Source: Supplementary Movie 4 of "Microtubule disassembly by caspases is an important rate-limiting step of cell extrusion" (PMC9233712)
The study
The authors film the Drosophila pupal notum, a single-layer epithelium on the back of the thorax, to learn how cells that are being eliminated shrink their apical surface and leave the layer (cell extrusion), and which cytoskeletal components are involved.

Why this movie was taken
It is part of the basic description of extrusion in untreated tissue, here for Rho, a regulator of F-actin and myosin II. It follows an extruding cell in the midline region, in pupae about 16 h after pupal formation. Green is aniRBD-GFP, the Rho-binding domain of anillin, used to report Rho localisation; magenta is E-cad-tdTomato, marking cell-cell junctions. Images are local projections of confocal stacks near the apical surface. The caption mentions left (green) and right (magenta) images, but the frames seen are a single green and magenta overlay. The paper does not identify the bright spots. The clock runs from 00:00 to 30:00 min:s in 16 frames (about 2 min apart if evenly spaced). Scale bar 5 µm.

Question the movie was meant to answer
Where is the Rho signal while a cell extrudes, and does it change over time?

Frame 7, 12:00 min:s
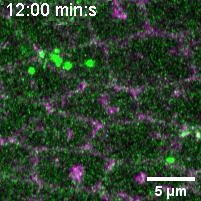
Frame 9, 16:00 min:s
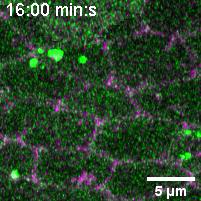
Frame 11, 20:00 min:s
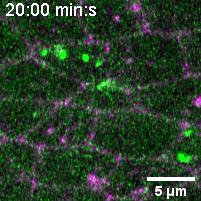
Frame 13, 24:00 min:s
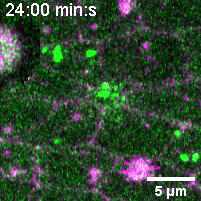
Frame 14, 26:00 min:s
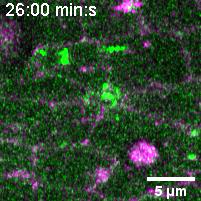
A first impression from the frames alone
Most of the apex closes before any local Rho focus, and the focus does not speed up absolute area loss. Seen: the cell visibly constricts by 12:00 with only diffuse sensor, and the first bright patch appears at 20:00. The approximate areas in the notes (about 24 µm2 at 16:00, 15 at 20:00, 7 at 24:00) give nearly the same loss per minute before and after the patch appears. Established: Rho activity is usually expected to drive apical constriction through actin assembly and myosin II. Inference: initiation may rely on loss of internal stiffness, on baseline tension or on neighbour pressure, with local Rho serving the final sealing. The fractional closure rate does rise late, so a late contribution is not excluded.

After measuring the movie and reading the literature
Dying cell shrinks before a Rho spot appears
In the one dying fly cell in this movie, over half of the visible surface was gone before a bright patch of Rho reporter was detected, and no later speeding up of the shrinkage was measured; the source paper already reports the late arrival of Rho.

First, what could not be shown. One cell carries this finding (1 of 1); no other movie has the Rho sensor. A segmentation made without my outlines agreed from 16 min but failed earlier, so early areas are hand-drawn. No experiment here tests cause.

Within those limits the observation holds. The apex falls from about 48 µm² to 19-20 µm² at 18 min, the last frame without a detected patch: 56-57% is gone. By 20 min, when the patch stands 12.9 robust SD above its surroundings over 156 pixels, 64-66% is gone. A spike-in shows that a patch half as bright would have been found at 18 min, but not one at 40%, and at 10 min even half brightness was missed. 'Before any focus' must therefore read 'before any focus of comparable brightness'.

The loss is 1.8-2.0 µm² per min at 10-20 min and 1.6-1.9 at 20-28 min. Fitted slope changes at patch onset are all towards slowing and within two standard errors of zero. Narrower windows (12-20 against 20-26 min) hint at a slight speed-up. Simulation gives 84-99% power for a speed-up of 1 µm² per min but only 30-61% for 0.5. The fractional rate nearly triples, as a constant absolute rate requires.

'Only diffuse sensor' also needs correction: interior sensor relative to neighbours rises from 0.92 to 1.32 by 14-18 min, before the patch. E-cad signal rises too, from 1.13 to 1.50, so crowding of junctions, focus or projection may explain it; weak early Rho is not excluded.

In the actin movie, rough outlines shrink from 15.6 to 4.6 µm² before actin brightens.

The source paper has the main point. It states that onset comes without a significant change in actin, myosin or Rho, enriched only in the last 10 min. Supplementary Fig. 1j appears to show this very cell, and 1k averages 31 cells. The reader's idea of lost internal stiffness under existing tension is the authors' proposal, based on microtubule loss, ROCK depletion and Taxol. This movie cannot test it, hence 'partly supported'.

What remains is the area rate across patch onset in one cell. The order is not universal: in amnioserosa the same sensor rises as area loss begins. Aligning the authors' 31 cells to patch onset, in area, would settle it. Interest is low.

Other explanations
1. Weak medial Rho activity drives early constriction. For: interior ratio 0.92 to 1.32 by 14-18 min; foci under about half brightness would be missed; Supplementary Fig. 1k creeps up slightly after onset (by eye); in amnioserosa the same sensor rises as area loss begins. Against: E-cad channel rises likewise, no rise in the first 10 min; ROCK depletion does not change speed significantly. Untested: a sensor-free control channel. About 0.2.
2. The focus keeps the rate from falling. For: constant absolute loss on a shrinking cell means rising fractional rate. Against: ROCK-depleted cells still extrude at similar speed, with altered shape. Untested: acute inhibition at focus onset. About 0.3.
3. The focus is debris or bright puncta entering the cell. For: puncta lie nearby throughout and form a track to it at 30 min (frames as given). Against: the patch begins on the cell's upper edge and stays with the closing apex; the paper marks it as late Rho accumulation. About 0.1.
4. Neighbour pressure drives closure: not tested, no probability given.

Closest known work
PMC9233712 (opened by passages and figures; source): nearest; same order, conclusion and apparently same cell. Left over: only the absolute area rate across focus onset, in one cell. PMC12402285 (opened by passages): same sensor in amnioserosa; medioapical Rho rises as soon as area begins to fall, the opposite order. PMC7132776 (opened by passages): larval epidermal cells can constrict and delaminate without detectable actin foci; actin, not Rho. PMC7810754 (opened by passages): MDCK extrusion, active RhoA accumulates unevenly after middle-stage E-cadherin loss; different cells, laser-induced. PMC10323232 (opened by search words): nothing on Rho timing found.

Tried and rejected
Same-shape sham polygons for interior sensor: biased early, since large shams include junctions; replaced by equal discs. Outline-free watershed: failed before 16 min. My earlier calculated limit of 42% of the 20-min focus: the spike-in showed it too optimistic, about half at 18 min and worse earlier. Circularity: no trend. MyoII area curve: not reliable. Saturation: none in the cell before 20 min, 6-60 px after, so late brightness is a lower limit. Repeated frames: none. The 181st frame of movies 2 and 3 is the first frame clock again and was not used.

